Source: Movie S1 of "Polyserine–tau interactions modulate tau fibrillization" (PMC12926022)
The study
The authors use cultured human cells and purified proteins to ask how polyserine domains, found in some nuclear speckle proteins, relate to tau and its aggregation.

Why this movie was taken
It shows cells with G3BP1 lacking added polyserine, for comparison with the fusion. HEK293T tau biosensor cells carry fluorescently tagged tau repeat domain with the P301S mutation (green; aggregates appear as bright green accumulations). They stably express mRuby-G3BP1 (magenta), a stress granule protein. Nuclei are stained with Hoechst (blue). Cells were transfected with tau seeds (Tg2541 mouse brain extract) and treated with pateamine A, a translation inhibitor, to induce stress granules. Single merged panel, live imaging, one image every 10 min for 16 h. The caption says imaging began immediately after seed transfection; the methods put pateamine A and imaging about 7 h later. No clock or scale bar.

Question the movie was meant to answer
When and where do tau aggregates appear in these cells, relative to the G3BP1 granules?

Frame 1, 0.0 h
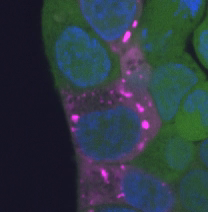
These HEK293T cells report whether soluble tau is being converted into aggregate. Their tagged P301S repeat domain contains the segment that builds tau filaments, and it normally stays dispersed until a filamentous seed enters the cytosol and templates its misfolding. Seeds from Tg2541 brain supply that template. Pateamine A disrupts eIF4A, so translation initiation stalls, and the released mRNPs condense with G3BP1 into stress granules. The experiment asks whether tau then aggregates at these granules or elsewhere, when G3BP1 carries no polyserine.

At this point tau is still soluble: it fills cytoplasm and nuclei evenly, varying between cells but with no bright accumulation. Stress granules, by contrast, have already assembled. In the few cells with strong mRuby-G3BP1, compact bodies and smaller puncta lie in the cytoplasm, many close to the nuclear envelope, over a remaining diffuse pool. This fits drug exposure before imaging, as the methods imply, although G3BP1 overexpression alone can also nucleate granules. Neighbouring cells show little mRuby-G3BP1, so any granules built from their endogenous G3BP1 would be invisible here. The strong G3BP1 expressers also appear to hold less tau, which could limit or hide aggregation in them. The seeds are unlabelled, so their uptake cannot be seen.

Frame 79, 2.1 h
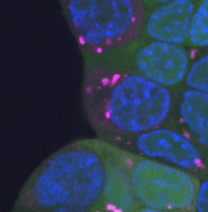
Tau has not yet converted to aggregate. The P301S repeat domain stays diffuse in cytoplasm and nuclei, with no bright focus at the G3BP1 granules or elsewhere, so granules alone have not been enough to concentrate it visibly.

The granules behave as dynamic condensates. In the strong expressers, scattered puncta give way to fewer, larger bodies beside the nucleus by about 0.7 to 1.4 h, probably by fusion, and then to smaller ones. Diffuse mRuby-G3BP1 also fades, perhaps from bleaching or blocked synthesis, though a focal shift could contribute to both. Weaker expressers also show granules, so the first note made granule visibility look too restricted.

One cell enters mitosis, rounding up with condensed chromosomes by 1.0 h. The granule seen beside its nucleus at 0.3 h is no longer visible, fitting the mitotic dissolution of stress granules known from other work. By 2.1 h a large interphase-like nucleus occupies its place, but no chromosome separation was seen, so division and slippage remain unresolved.

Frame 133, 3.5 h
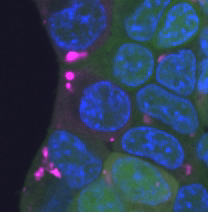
Tau remains soluble at 3.5 h: the P301S repeat domain is still diffuse, with no bright focus in cytoplasm or nuclei. Either seeded growth has not begun in these cells or it is still too small to resolve.

Stress granules persist and keep rearranging. In the strongly tau-expressing cell, adjacent G3BP1 clumps at 2.3 h give way to one rounded body beside the nucleus by 2.6 h, consistent with liquid-like coalescence. It is missing by 3.0 h, but a faint body there at 3.3 to 3.5 h makes leaving the focal plane likelier than dissolution. Its paler signal suggests tau is not strongly excluded, though overlapping diffuse tau could explain this without enrichment.

At the colony margin, the cell that has just left mitosis flattens and regains stress granules. It shows almost none at 2.1 h, when its nucleus has just re-formed, then one or two beside that nucleus by 2.2 h and several by 2.4 h. Reassembly as the mitotic block on condensates is lifted, with translation still inhibited, is the likely cause, though some granules may only have moved into focus. Large bodies recur in the strong expressers, so the shrinkage noted earlier was probably not a lasting trend.

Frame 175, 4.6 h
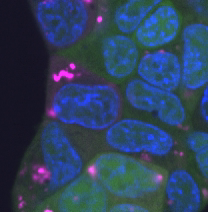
Tau is still soluble at 4.6 h, even though the cells have held large G3BP1 bodies for much of this interval. The P301S repeat domain stays diffuse, so concentrating G3BP1 alone has not visibly triggered tau conversion. In the strongly tau-expressing cell, bodies at the two ends of the nucleus look pale, but G3BP1 overlapping diffuse tau could explain that without enrichment.

The condensates rearrange quickly. In the central strong expresser, scattered granules gather into a large body against the nucleus by 4.1 to 4.3 h, probably by fusion. By 4.5 h it has given way to smaller pieces, and by 4.6 h to a winding chain, through fragmentation or a changing optical section of a lobed body. That chain has not rounded up, suggesting viscous or loosely joined material rather than freely flowing droplets. The nucleus flattens beside the large body, then changes shape again; the granule may press on it, but cell movement could equally deform it. The marginal cell's granules likewise compact, then loosen.

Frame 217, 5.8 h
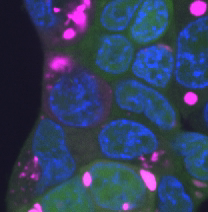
Tau may be starting to convert in the central strong G3BP1 expresser: the first thin tau threads appear beneath its granules, at the edge of the nucleus, at 5.6 h and recur at 5.8 h. No such thread was visible there up to 5.4 h. They are faint, and they lie a short way from the granules rather than in them, so they are only probable early filaments. Granules are now prominent in several other cells without any tau focus. In the strongly tau-expressing cell, a large body persists at one nuclear end from 4.8 h, pale where it overlaps diffuse tau.

That persistent body stays elongated between nucleus and cell border, so confinement or limited fluidity may prevent rounding. In the low-tau cell deeper in the colony, the granules are nearly spherical by 5.8 h, as expected of condensates with surface tension. Their signal fluctuates, and a low-tau nucleus comes to occupy the place of a tau-richer one, so cell movement probably contributes as well as fusion.

The central cell's chain breaks into scattered pieces, then a blurred mass, while its nucleus rounds. The upper marginal cell's granule mass comes into view over two successive images, at 5.6 and 5.8 h, favouring movement into view over assembly.

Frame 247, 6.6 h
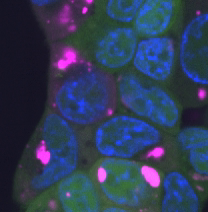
Tau is probably beginning to convert to aggregate in the central strong G3BP1 expresser. The faint threads noted over its nucleus recur as small specks and short filaments, clearest at 6.3 h beside the granule mass and touching its edge, and still visible between granule and nucleus at 6.6 h. They lie next to the condensate rather than filling it, so contact could reflect local templating, or simply crowding into the same perinuclear space. This cell looks tau-poor, so low tau has not prevented aggregation here as the first note suggested. Its diffuse nuclear tau, about two-thirds of a neighbour's, holds steady through this interval, so the filaments have not yet taken up a noticeable share of the soluble pool. The tau-rich cell keeps two large G3BP1 bodies at its nuclear ends without a distinct tau focus.

In the lower marginal cell, scattered granules gather into a compact body by 6.2 h, probably by coalescence, and it persists against the nucleus. The round granule in the deeper low-tau cell fades at 6.2 to 6.3 h, then returns, favouring focal movement over dissolution.

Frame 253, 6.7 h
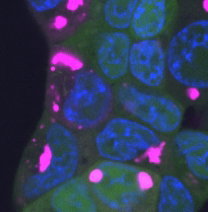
Tau conversion in the central strong G3BP1 expresser looks more secure: faint tau filaments are again visible in the cytoplasm, now both just beneath the granule mass and farther along the side of the nucleus. Their recurrence argues against noise, while their spread makes strict confinement to the granule surface less likely. Filaments may be growing or moving out from the granule's vicinity, or a new optical plane may simply expose more of them. The large granule itself, now a continuous curved band, shows no visible tau inside, though its intense G3BP1 signal could mask a weak one.

Condensates elsewhere differ in shape. In the tau-rich cell, one body becomes nearly round and the other more compact, consistent with surface tension, so their earlier elongation did not mean they were rigid. In the low-tau neighbour above, the granule instead has angular arms beside a grooved nucleus, suggesting incomplete fusion or confinement. Neither cell shows a distinct tau focus.

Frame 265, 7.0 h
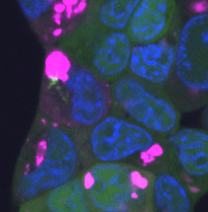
Tau aggregate in the central strong G3BP1 expresser is now unmistakable and meets the stress granule directly. Tau filaments stay faint below the granule at 6.9 h, then by 7.0 h form a bright tuft at its edge, with streaks overlapping its rim and a finer, tangled network trailing beside the nucleus. The previous note's tau-free granule interior may still hold, but its border clearly does not exclude tau. The granule could be promoting filament growth or capturing and bundling filaments formed nearby; the earlier detached threads keep capture plausible. A jump between images ten minutes apart cannot separate growth from movement into focus, especially as the nucleus also changes profile.

Over the same interval the granule goes from curved band to lobed mass to large rounded body, consistent with coalescence and surface tension. The low-tau neighbour's granule likewise draws in its arms. The tau-rich cell still lacks a distinct focus, so neither granules nor abundant soluble tau suffice; effective seed entry may be limiting.

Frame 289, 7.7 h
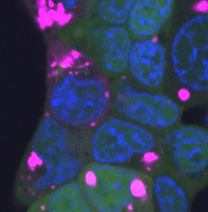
The tau aggregate in the central strong G3BP1 expresser stays with the stress granule as both rearrange. Its tuft remains docked on the granule's nuclear-facing edge at 7.3 h, then extends straighter filaments away from it by 7.4 to 7.6 h. Fainter threads also appear between the granule's side arm and the nucleus. By 7.7 h G3BP1 is in scattered pieces with thin tau filaments running among them, while the nucleus has rounded and shifted. This persistence suggests physical attachment, though confinement in the same perinuclear space could also keep them together. The filaments' dimming at 7.7 h more likely reflects reorientation or a focal shift than disassembly.

The granule became lobed again within about 20 minutes, so its rounding at 7.0 h was not lasting evidence of fluid coalescence. In contrast, a granule beside the large nucleus deeper in the colony is nearly spherical by 7.7 h. The tau-rich cell's smooth bodies still show no distinct tau focus, so conversion remains cell-specific.

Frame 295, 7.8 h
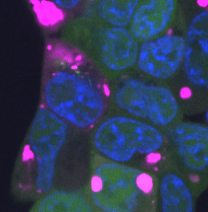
Tau filaments in the central strong G3BP1 expresser persist as its granule mass changes again, so the aggregate does not depend on one large, intact condensate in view. Short tau specks and threads still lie between the G3BP1 pieces and the nucleus, some touching a small granule and others running along the nuclear edge without one. Tau therefore remains near G3BP1 but is not confined to its surface. The mRuby-G3BP1 haze above the pieces is local, so a granule shifted out of focus is likelier than dissolution.

In the upper marginal cell, separate lobes give way to one continuous mass within a single frame, consistent with fusion or a different optical section. The lower marginal cell's nucleus now narrows into a tail beside a dim, tau-poor region; neighbouring cells may be squeezing it, or its lobe may have rotated. The tau-rich cell keeps both rounded granules, still without a distinct tau focus.

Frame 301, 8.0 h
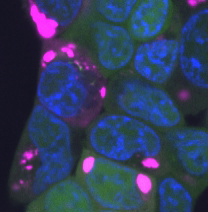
Tau aggregate in the central strong G3BP1 expresser now sits with the smallest granules rather than the largest. A short, curved tau filament lies at the nuclear shoulder with tiny G3BP1 puncta overlapping it, while the two big bodies above the nucleus show no visible tau. Those puncta could be bound to the filament or merely superimposed on it. As the nucleus narrows and shifts aside, a small branched tau speck appears in the uncovered cytoplasm with no granule touching it. Granule contact is therefore not needed to maintain aggregate, though where this piece first formed is unknown.

The two large bodies occupy the area of the earlier G3BP1 haze, supporting a granule that had been out of focus rather than dissolving. The lower marginal cell's compact granule gives way to scattered pieces as its tailed nucleus broadens, so rotation or a new optical section could explain both. The tau-rich cell's two granules persist, still without a tau focus.

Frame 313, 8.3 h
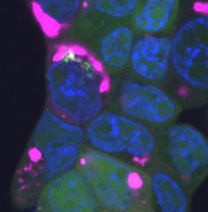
Tau aggregate in the central strong G3BP1 expresser is now wedged between large stress granule bodies, so the smallest-granule association at 8.0 h was not lasting. Faint specks beneath the granules at 8.2 h give way by 8.3 h to a dense tau knot in the cleft between two bodies, overlapping strong G3BP1 signal. Branched filaments run from it along the nuclear side, with a second tangle beneath the next granule. The two materials may interdigitate, or simply overlap in depth.

Scattered G3BP1 puncta become a nearly continuous arc toward the cell border, with most tau between arc and nucleus. Tau could be bridging granules, or a juxtanuclear pocket could be gathering both. The abrupt brightening probably mixes refocusing with any real growth.

In the lower marginal cell, fragments gather into an angular body that rounds within 10 minutes, consistent with coalescence. One granule in the tau-rich cell shrinks stepwise, by dissolution or leaving focus; there is still no distinct tau focus.

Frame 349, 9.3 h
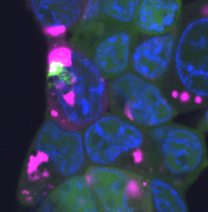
Tau aggregate in the central strong G3BP1 expresser is consolidating at the stress granule, probably by continued filament growth and bundling. The knot becomes a broader, brighter patch by 8.5 to 8.6 h and stays bright in every later frame, so refocusing alone now explains its brightening less well. It remains docked on the granule's nuclear-facing side while the G3BP1 arc breaks at its far end, shortens and compacts toward the colony's free edge. Moving together supports physical attachment, although the reshaping nucleus could carry both.

Looser tau filaments trail into the nuclear indentation, and at 9.0 h they mesh around small G3BP1 pieces. A nearby G3BP1 body then lies apart by 9.3 h without visible tau, so the association is selective or local rather than general to granules.

The tau-rich cell's shrunken granule is large again at 8.5 h, favouring a focal shift over the dissolution considered earlier; it still shows no tau focus. The lower marginal cell's rounded body fragments, then regathers irregularly.

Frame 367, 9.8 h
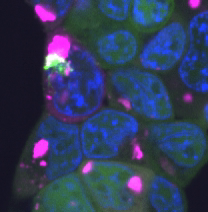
The tau aggregate in the central strong G3BP1 expresser keeps growing at the stress granule, and the growth is now draining the cell's soluble tau. Diffuse tau in its nucleus has fallen by more than a third since 8.2 h, while a neighbouring nucleus has hardly changed, so recruitment into the deposit explains the loss better than bleaching. The deposit stays bright and docked on the granule's nuclear-facing side in every frame, and by 9.8 h it spans most of that base as a broad cap reaching the cell border, with a looser tangle trailing over the nucleus. A tilted optical section could also widen the cap. Tau overlaps G3BP1 at the junction but does not visibly invade the main body. The tau-free body noted at 9.3 h blurs by 9.4 h, probably leaving focus.

Beside the large deep nucleus, three round granules become two, touching at 9.6 h, then one by 9.8 h. The survivor is no larger, so fusion is unproven. A nearby elongated granule becomes round between 9.4 and 9.6 h, as a liquid-like condensate would. The tau-rich cell's granules still show no distinct tau focus.

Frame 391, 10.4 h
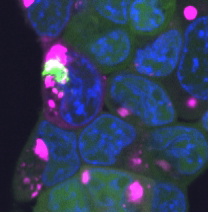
Tau aggregate in the central strong G3BP1 expresser is enlarging and filling in. Its loose tangle fills in between 10.1 and 10.4 h, leaving a dense hook that curves from the granule base down the nuclear side, and its bright area is roughly 40% larger than at 9.8 h. Diffuse tau in its nucleus has meanwhile fallen by more than half since about 8 h, with little loss in a neighbour, so filament growth fed by the soluble pool is probably the main cause. The nucleus also draws away there and may uncover more aggregate.

G3BP1 now lies on both sides of the tau. Scattered pieces appear below it from 10.0 h, and by 10.4 h one body abuts its underside, with rounded granules trailing away without visible tau. The zone of overlapping tau and G3BP1 also enlarges and runs along the hook's nuclear edge, so G3BP1 may coat or interpenetrate the aggregate; depth overlap and saturated signal could exaggerate this.

The tau-rich cell's larger granule blurs at 10.1 h, then returns, favouring a focal shift, still without a tau focus. Beside the large deep nucleus, a second granule reappears at 10.3 h, weakening the fusion suggested earlier.

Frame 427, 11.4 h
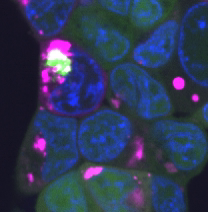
The tau aggregate in the central strong G3BP1 expresser is reaching full size and becoming more intermixed with stress granule material. Its bright area levels off from about 10.9 h, while the share that overlaps G3BP1 rises from about 40% at 10.4 h to about half, with overlapping flecks inside the remaining tau and G3BP1 pieces embedded along its underside. The earlier hook becomes a ragged, blocky mass without losing area, while the tau-free part of the granule flattens into a cap. Probably tau filaments are advancing into the granule or G3BP1 is binding the aggregate, though stacking in depth and saturated signal could mimic mixing. Diffuse tau in the nucleus has fallen by about two-thirds since 8 h, so soluble tau may now be limiting growth. Most scattered granules along the cell border still carry no visible tau.

Beside the large deep nucleus, a round granule stays intact while a smaller neighbour fades, vanishes and sharpens by 11.4 h, so focal movement explains its coming and going better than fusion. The tau-rich cell's larger granule blurs while its other elongates along the cell edge; neither shows a tau focus.

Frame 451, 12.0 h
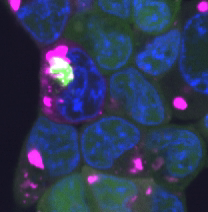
The tau aggregate in the central strong G3BP1 expresser holds its size and its attachment to the stress granule, so growth in this plane has stalled as soluble tau runs low. Diffuse tau in its nucleus is down by about four-fifths since 8 h, while neighbours keep most of theirs. The bright overlap between tau and G3BP1 still covers about half of the aggregate, at the junction and as flecks within it, although most loose G3BP1 pieces along the underside have separated or left focus by 12.0 h. Scattered granules along the cell border still carry no visible tau. The nucleus now curves around the aggregate, perhaps indented by a stiff deposit, although it changed shape before tau accumulated.

Beside the large deep nucleus, a small granule nears its round neighbour at 11.6 h and is gone by 11.7 h. The survivor stays round until 11.9 h, then bulges to one side at 12.0 h, possibly a delayed fusion or deformation.

In the tau-rich cell, the granules still show no distinct tau focus. A faint round tau spot recurs in the neighbour above the central cell, too weak to call aggregate.

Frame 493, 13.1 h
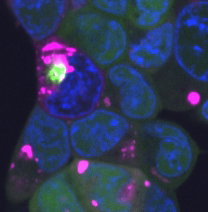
The tau aggregate in the central strong G3BP1 expresser outlasts the break-up of its granule, so it behaves as the more solid partner. G3BP1 forms one mass above the tau until about 12.6 h, then opens into lobes, and by 13.1 h a flat band lies apart along the cell's upper border. The tau instead becomes a compact, rounded knot, still attached to the piece beside the nucleus. The broad overlap cap narrows from 12.7 h to that nuclear-facing side, leaving G3BP1 bound to one face, unless a tilted section hides the rest. The knot's cross-section falls by about 40%, through tighter bundling or a different section. Disassembly is unlikely, because diffuse tau does not return: by 13.0 h the nucleus has almost none, while a neighbour keeps about four-fifths of its 8 h level. The aggregate has therefore probably taken up most of the cell's soluble tau.

The nucleus still curves around the knot. Beside the large deep nucleus, the round granule nearly vanishes at 12.6 to 12.7 h and returns smooth, favouring focal movement; its earlier bulge was transient. The low-tau neighbour's granule gives way to scattered puncta, by fragmentation or refocusing. The tau-rich cell still lacks a tau focus, and the faint spot in the cell above is no longer evident.

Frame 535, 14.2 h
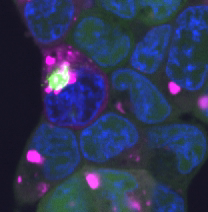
The tau aggregate in the central strong G3BP1 expresser stays intact while much of the tau-free G3BP1 around it breaks up. The condensate fragments by 13.5 h, partly regathers above the tau at 13.7 h, then thins to small pieces and haze by 14.1 to 14.2 h, through dispersal or loss of focus. G3BP1 touching the tau persists: bodies now sit beside and beneath the knot, and the overlap zone runs along its nuclear-facing side. The aggregate may therefore hold G3BP1 as the rest rearranges, and the one-faced attachment suggested at 13.1 h no longer holds. The knot shrinks and dims at 13.4 h, then doubles in cross-section by 14.2 h; with almost no diffuse tau left to recruit, refocusing explains this better than growth.

A faint tau spot appears inside the nuclear outline at 14.1 to 14.2 h, where the emptied nucleus makes it stand out. It could be nuclear aggregate or cytoplasmic tau in a fold.

Beside the large deep nucleus, the round granule stays spherical until it meets the nuclear envelope at 14.1 h, then turns angular, probably deformed as a soft condensate would be. The tau-rich cell's granule cycles between angular, elongated and round shapes, still without a tau focus.

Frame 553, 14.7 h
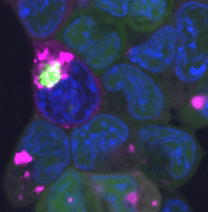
The tau aggregate in the central strong G3BP1 expresser remains one compact deposit while the surrounding stress granule material regathers. The haze and small G3BP1 pieces above it become distinct puncta by 14.4 h and large, irregular bodies by 14.6 to 14.7 h. The break-up in the last note was therefore not lasting dispersal; coalescence and refocusing could both contribute. The tau knot's upper end blurs at 14.4 h, then returns with its G3BP1 overlap, so the apparent shrinkage was probably a focal change and the attachment persists. The largest G3BP1 bodies still carry no visible tau.

A faint tau spot within the nuclear outline is clearest at 14.4 h and weaker afterward. It could be a small nuclear accumulation or cytoplasmic tau in a nuclear fold, and has no visible G3BP1 partner.

The tau-rich cell's large granule vanishes between 14.6 and 14.7 h, leaving faint haze, so focal loss is likelier than dissolution. There is still no tau focus there.

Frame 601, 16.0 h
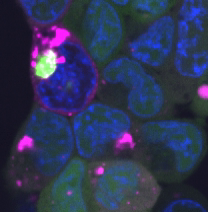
The tau aggregate in the central strong G3BP1 expresser ends as a compact, stable deposit, with some G3BP1 held against it while the rest keeps remodelling. The knot dims twice, at about 15.0 and 15.4 h, and recovers fully at 15.2 h and again from 15.5 h as a dense oval, which means focal shifts rather than disassembly. A small G3BP1 spur stays between knot and nucleus throughout, and the overlap zone on that side fades and returns with focus. Tau-free G3BP1 instead goes from a bar to scattered pieces, an arc and separate lobed bodies. Aggregated tau may therefore trap or slow nearby G3BP1, though crowding by the nucleus could also hold it. Diffuse tau remains almost absent from this cell's nucleus but not from its neighbours'.

The faint tau spot recurs at the same nuclear site and moves with the nucleus, making it less likely to be noise; an envelope fold remains possible.

The tau-rich cell's granules refocus or reassemble without a tau focus. Over 16 h, clear conversion appears in one cell, beside its granules, so granules alone do not suffice.

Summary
Pateamine A blocks eIF4A-dependent initiation, and the released mRNPs condense with G3BP1 into stress granules. Separately, brain-derived seeds that reach the cytosol can template the soluble P301S repeat domain into filaments. At 0 h granules were already present and tau was diffuse. Granules remodelled throughout, some rounding or apparently merging like liquids, though focal shifts mimic many of these changes; one cell lost its granule in mitosis and regained granules on leaving it (1.0 to 2.4 h). The first faint tau threads appeared in the central strong G3BP1 expresser at 5.6 to 5.8 h. Filaments beside its granule were probable by 6.3 to 6.6 h, and a tuft at the granule edge was unmistakable at 7.0 h. The filaments moved with granule pieces, thickened into a knot from 8.3 h, and grew about sixfold in area by 10.9 h, when growth levelled off. Diffuse nuclear tau drained over the same period and was almost gone by 13.0 h. By 16 h the aggregate was a compact oval, while tau-free G3BP1 kept rearranging.

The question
Partly. Aggregate appears at about 6 to 7 h of imaging, perhaps 7 h later relative to seeding, given the conflicting start times. The first threads lie a short way from the granules (5.6 to 5.8 h); tau then sits beside the granule (6.6 and 7.0 h) and stays attached at its edge, with about half its area overlapping G3BP1 at 10.9 to 12.0 h. Contact is not absolute: a tau speck lies free at 8.0 h, and most granules carry no tau focus. Only one cell clearly converts, while granule-bearing neighbours do not, so granules alone do not suffice. Earlier work in similar cells found tau aggregates forming independently of G3BP1 granules and docking on them later (PMC9934293), which fits capture, but nucleation at the granule cannot be excluded here. A S1/S2 swap looks unlikely: in the fusion movies tau and the fusion protein coincide almost completely, whereas here, as in the other plain G3BP1 movie, they lie side by side.

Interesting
The aggregate drains soluble tau. The converting cell's diffuse nuclear tau is steady until about 8.2 h, falls by more than half by 10.4 h and is almost gone by 13.0 h, while a neighbour keeps about four-fifths. The cell started tau-poor, but bleaching cannot explain the difference. Confidence is fairly high for loss of the soluble pool, lower for its full transfer into the aggregate. Whole-cell tau in z-stacks, with unseeded controls, would separate redistribution from degradation.

Aggregated tau may immobilise nearby G3BP1. From 13 to 16 h, G3BP1 touching the knot persists while the rest breaks up and regathers. Confidence is moderate, since the nucleus may confine both. FRAP of touching versus free G3BP1, and granule dissolution with 1,6-hexanediol or cycloheximide, would test trapping.

A faint tau spot within the nuclear outline, first seen at 14.1 h and recurring to 16.0 h, could be a second, nuclear aggregate. In tau biosensor cells, nuclear aggregates form in speckles after cytoplasmic ones, by secondary seeding (PMC12934672), and this order fits. Confidence is low, as an envelope fold is possible. Z-stacks with lamin and SRRM2 staining would decide.

